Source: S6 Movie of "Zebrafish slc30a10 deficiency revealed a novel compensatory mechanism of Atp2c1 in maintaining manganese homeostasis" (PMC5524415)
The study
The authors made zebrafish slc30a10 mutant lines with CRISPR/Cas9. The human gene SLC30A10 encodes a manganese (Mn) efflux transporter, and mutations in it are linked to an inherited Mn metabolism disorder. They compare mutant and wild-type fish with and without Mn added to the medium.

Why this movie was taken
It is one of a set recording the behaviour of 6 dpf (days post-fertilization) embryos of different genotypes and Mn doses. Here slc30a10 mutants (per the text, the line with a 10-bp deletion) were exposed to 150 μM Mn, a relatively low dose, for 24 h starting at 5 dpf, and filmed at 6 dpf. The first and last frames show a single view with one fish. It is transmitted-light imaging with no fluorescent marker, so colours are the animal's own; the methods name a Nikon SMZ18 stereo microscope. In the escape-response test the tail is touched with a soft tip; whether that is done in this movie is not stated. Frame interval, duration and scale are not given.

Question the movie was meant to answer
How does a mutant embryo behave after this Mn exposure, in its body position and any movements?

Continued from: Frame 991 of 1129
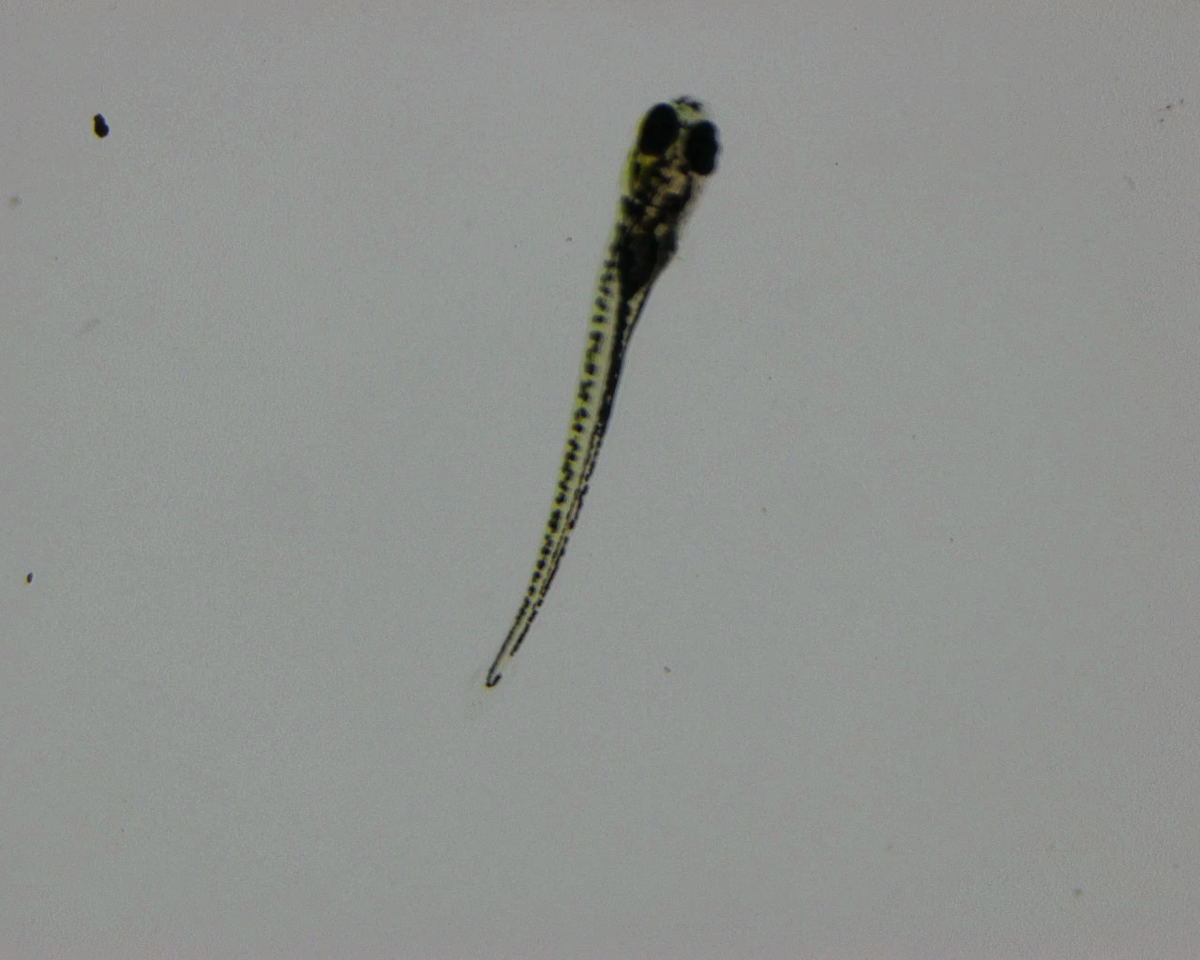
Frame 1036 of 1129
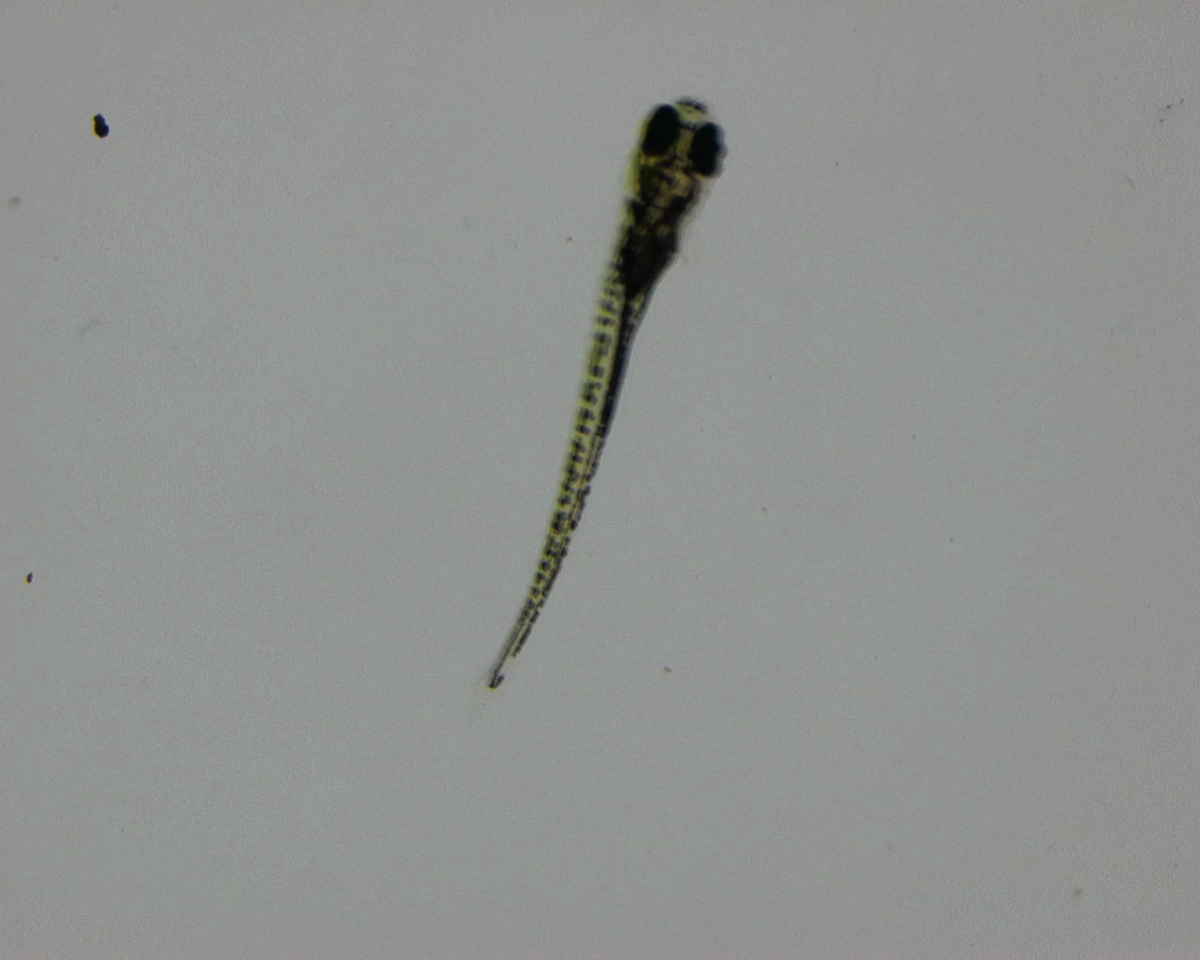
The larva stops sinking before it reaches its flank and rolls up again. Around 1003–1013 the swim bladder's oval shows faintly and the dorsal melanophores are crisp, yet the eyes remain wide apart, so the fish pauses at a partly raised angle. It is already turning up slowly by 1025. At 1036 the movement quickens: the melanophores smear from the front trunk into the tail, the swim bladder edge blurs, and the dorsal row lies farther in than at any earlier time.

The head and tail tip both move slightly toward the ventral side, while particles stay put, so axial contraction, perhaps with fin force, again seems likeliest. This time the pulse starts from a held angle and adds to it, which suggests that postural tone persists between pulses instead of vanishing. The repeated, tilt-opposing direction makes weak vestibular righting more plausible, although spontaneous drive is not excluded. There is still no swimming bout, and the roll's outcome is open.

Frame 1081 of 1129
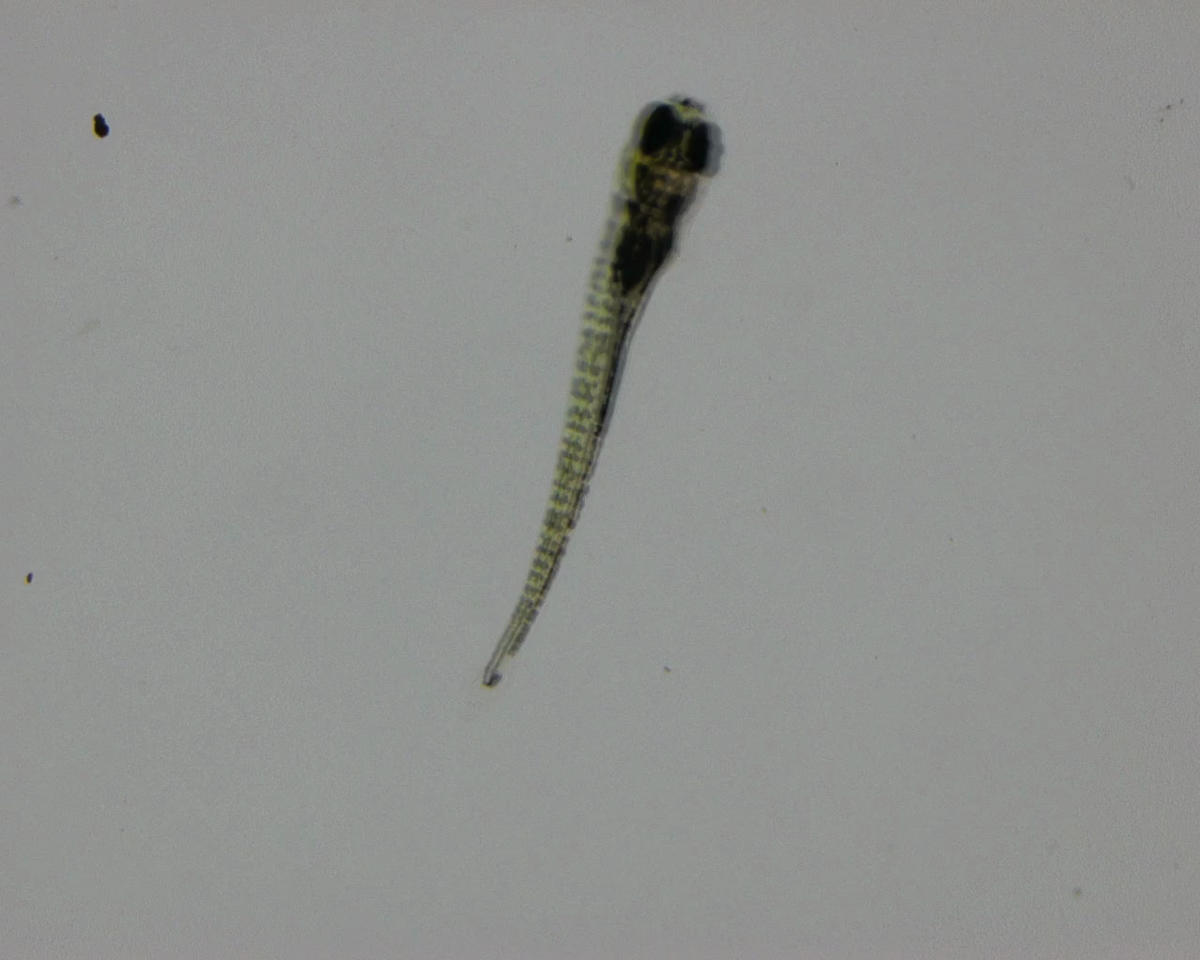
The larva reaches its most upright posture of the movie so far, keeps most of it briefly, and then abruptly starts to lose it. After 1036 it rolls a little farther, to a peak near 1047, with the dorsal melanophores well in from the trunk's edge and much of the swim bladder covered. Through about 1073 it sinks only slightly and the eyes stay wide apart. It is still not back-up and does not swim.

At 1081 the eyes have ghosts and the melanophore rows double from front trunk to tail, while particles stay sharp. The fish occupied two positions within one recorded picture, so this is rapid movement. The added row lies along the trunk's dorsal edge, where it sits in the flank tilt, and the head and front trunk shift toward the dorsal side. The body is therefore probably turning back toward its flank, as at 856. Released muscle tone or an opposing contraction along the trunk would both fit, and left-right swimming strokes are not visible.

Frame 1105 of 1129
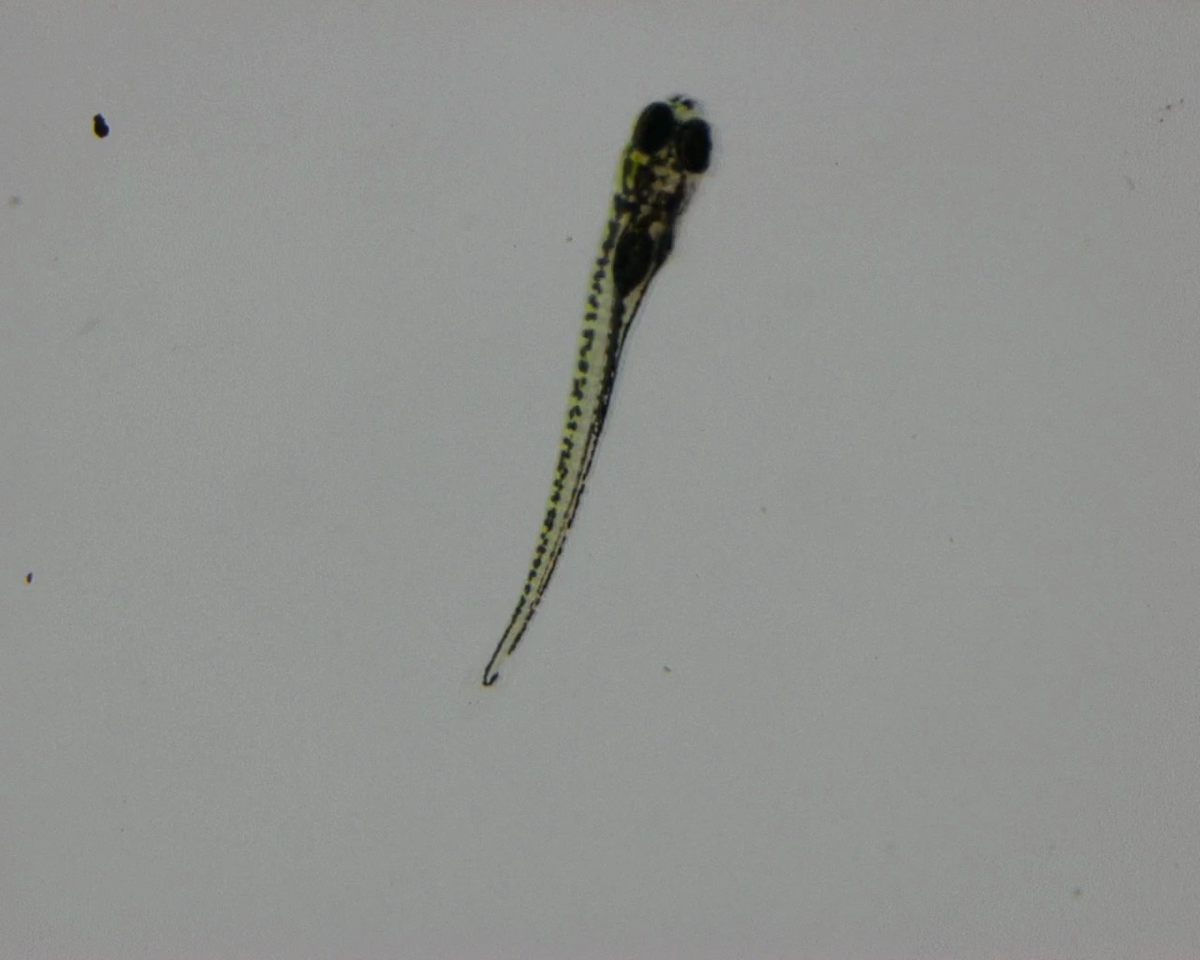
The larva has dropped back to its oblique resting tilt, confirming that the movement at 1081 was an abrupt roll toward the flank. By 1093 the dorsal melanophores already form a nearly single row along the trunk's edge and the eyes sit close together. By 1105 the swim bladder's oval is plain, the tail tip has shifted only slightly, and particles have not moved.

The fading ghost on the ventral side of the head is the old position lingering in the recording for about two captured pictures. The slow returns after rolls such as 263 and 355 lasted longer than that, so they were real, and this drop is of a different kind. The raised posture kept from about 950 was probably supported by muscle tone that suddenly released, or was ended by an opposing twitch. Upright posture is not secured and no swimming follows. Whether balance sensing, hindbrain drive or muscle fails remains unknown.

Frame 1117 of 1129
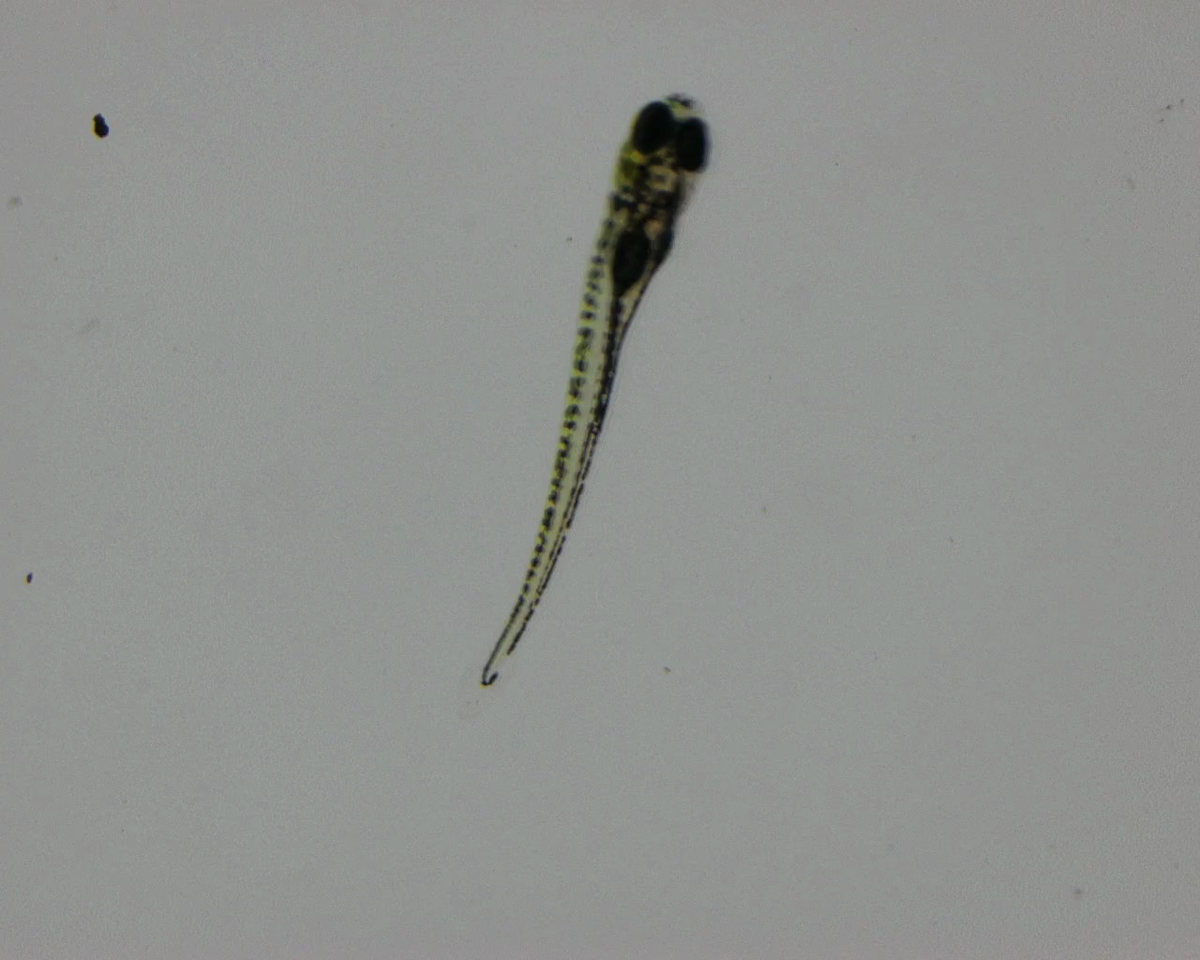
The larva makes another small, brief movement, again without righting or swimming, and it turns farther onto its flank. It holds its oblique tilt through about frame 1107. By 1117 the head and front trunk have shifted slightly toward the dorsal side, and the dorsal melanophores are smeared and partly doubled from the front trunk into the tail, fading before the tip. The tip and particles stay put, so a weak axial muscle or fin contraction remains likelier than water flow.

The eyes close together slightly, and the swim bladder stays plain with more pale ventral tissue exposed. This shares its direction with the events at 628, 856 and 1081, but here the fish was not in a raised posture, so it is not simply losing one. A movement that adds to the tilt fits spontaneous motor drive, or a passive lurch, better than vestibular correction. Its outcome is still open.

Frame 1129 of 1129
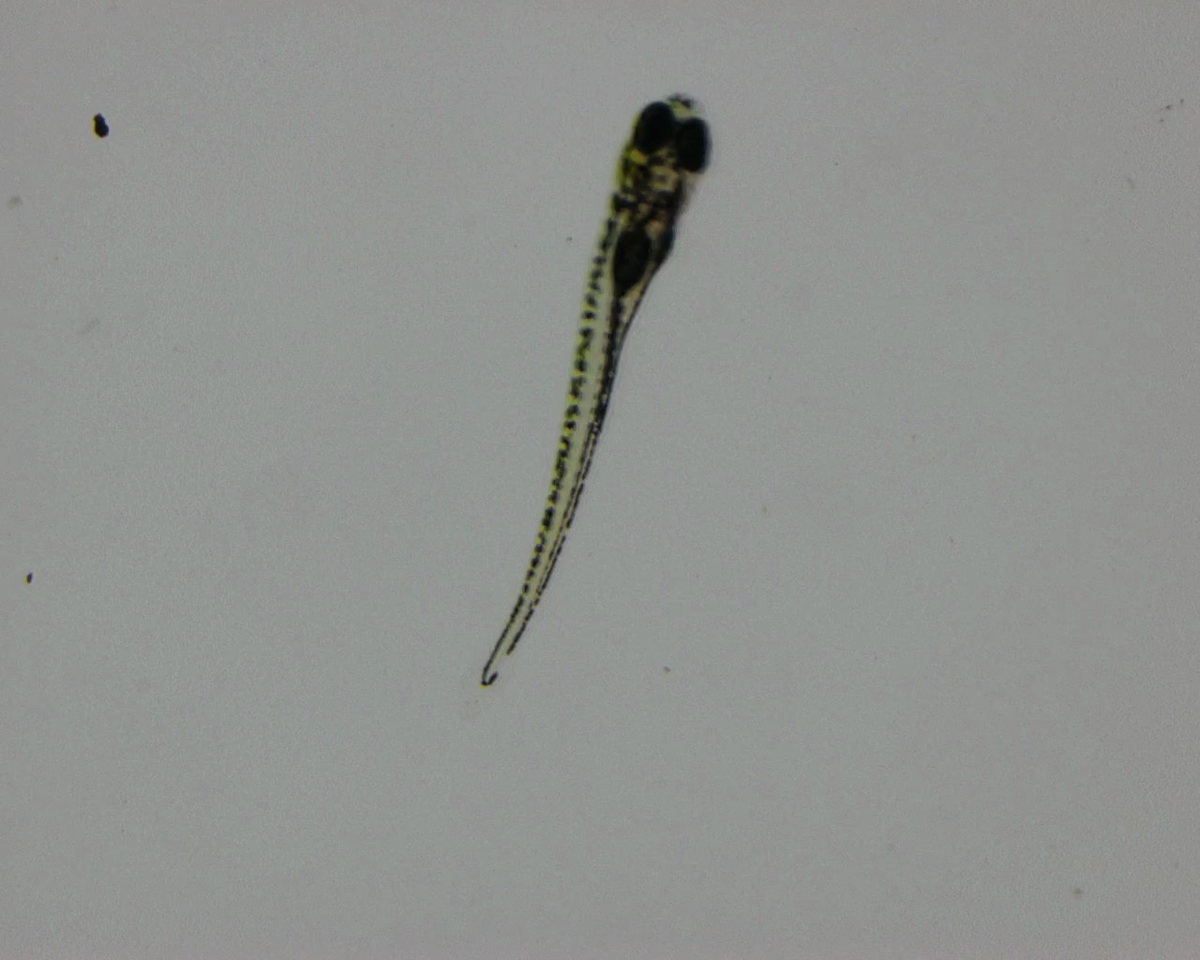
The larva settles after its last movement and ends the movie still tilted, leaning slightly farther onto its flank than at the start. By 1129 the dorsal melanophores have sharpened into nearly single spots along the trunk's edge. The head has drifted back only a little, while the eyes stay close together and the swim bladder's oval stays plain. So the change at 1117 is kept at least this long and was not the start of a roll toward back-up.

Across the movie, motor neurons and muscle still produce repeated rolls toward back-up and even two partly raised spells, but these neither reach upright nor join into left-right swimming. That fits impaired postural control from Mn build-up, with impaired balance sensing, weak hindbrain drive or weak muscle all possible. In other work, wild-type larvae in much more Mn float sideways and have impaired hair-cell transduction [PMC4213728]. The dark oval, if a gas-filled swim bladder, makes failed inflation unlikely. One fish alone cannot show that Mn or the mutation is the cause, and with no touch seen, its escape response remains untested here.

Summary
A larval zebrafish stays back-up when the inner ear senses tilt and hindbrain circuits drive a slight body bend near the swim bladder, with some help from fins [PMC10006170]; spinal circuits produce swimming bouts. In this Mn-exposed mutant, muscle still turned the body toward back-up again and again, but upright posture was never reached. The fish began obliquely rolled and nearly still to about frame 125. Weak rolls toward back-up then began near 137, 241, 331, 423, 493 and 583, some 70–100 frames apart, each followed by slow sinking. At 628 it moved the opposite way, onto its flank. A tail-weighted movement at 721 led to a more upright posture, held to about 833 and lost abruptly at 856. A second raised spell ran from about 950 to 1073, most upright near 1047, and ended abruptly at 1081. The fish leaned farther onto its flank at 1117 and ended so.

The recording has only about 99 distinct pictures, each repeated for about 12 frames, and old positions linger for about two pictures. Smears and doubling are therefore poor measures of speed. The slow sinking lasts longer than this and is real.

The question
The larva lay between back-up and its flank, rolled weakly and repeatedly against the tilt, twice held a partly raised posture, and did not swim. Frames 1 and 1129 show the tilt; 139, 355, 493 and 970 show rolls toward back-up; 809 and 1047 show the raised spells; 856 and 1081 show the drops. Head and tail stayed within a few hundredths of a body length throughout.

For this fish the answer is clear, except that single fast strokes could be missed. In the companion movies, most untreated mutants in view (S4) and wild types in 250 μM Mn (S7) rest back-up. At this same dose (S5), some mutants lie on their flank while dish-mates stay upright. That supports a posture effect tied to Mn exposure in mutants, with variation between fish. The untreated mutants can also rest without swimming for over ten seconds by that movie's clock, so stillness alone is not a defect; the tilt is. The mechanism stays open, and no touch was seen, so escape is untested here.

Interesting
The early rolls recur at fairly even intervals and all oppose the tilt. This could be a weak balance reflex that fires and fades, or a spontaneous motor rhythm; I am fairly sure of the pattern, unsure of the cause. Motor nerve recordings during controlled tilting, in many fish, would separate them.

The two raised spells faded little for about 100 frames, then ended within one or two pictures. Sustained tone that lets go, an opposing twitch, or two stable mechanical positions would fit; my confidence is low to moderate. High-speed side views before and after reversible paralysis would tell them apart.

The fish stayed tilted despite a probably inflated swim bladder. In wild-type larvae given 1 mM Mn, sideways floating came with underdeveloped swim bladders and impaired hair-cell transduction that recovered after Mn was removed [PMC4213728]. A hair-cell fault without a bladder fault is therefore a reasonable guess here. Hair-cell dye uptake, otolith imaging and bladder volume across genotypes and Mn doses, with recovery in clean water, would test it.

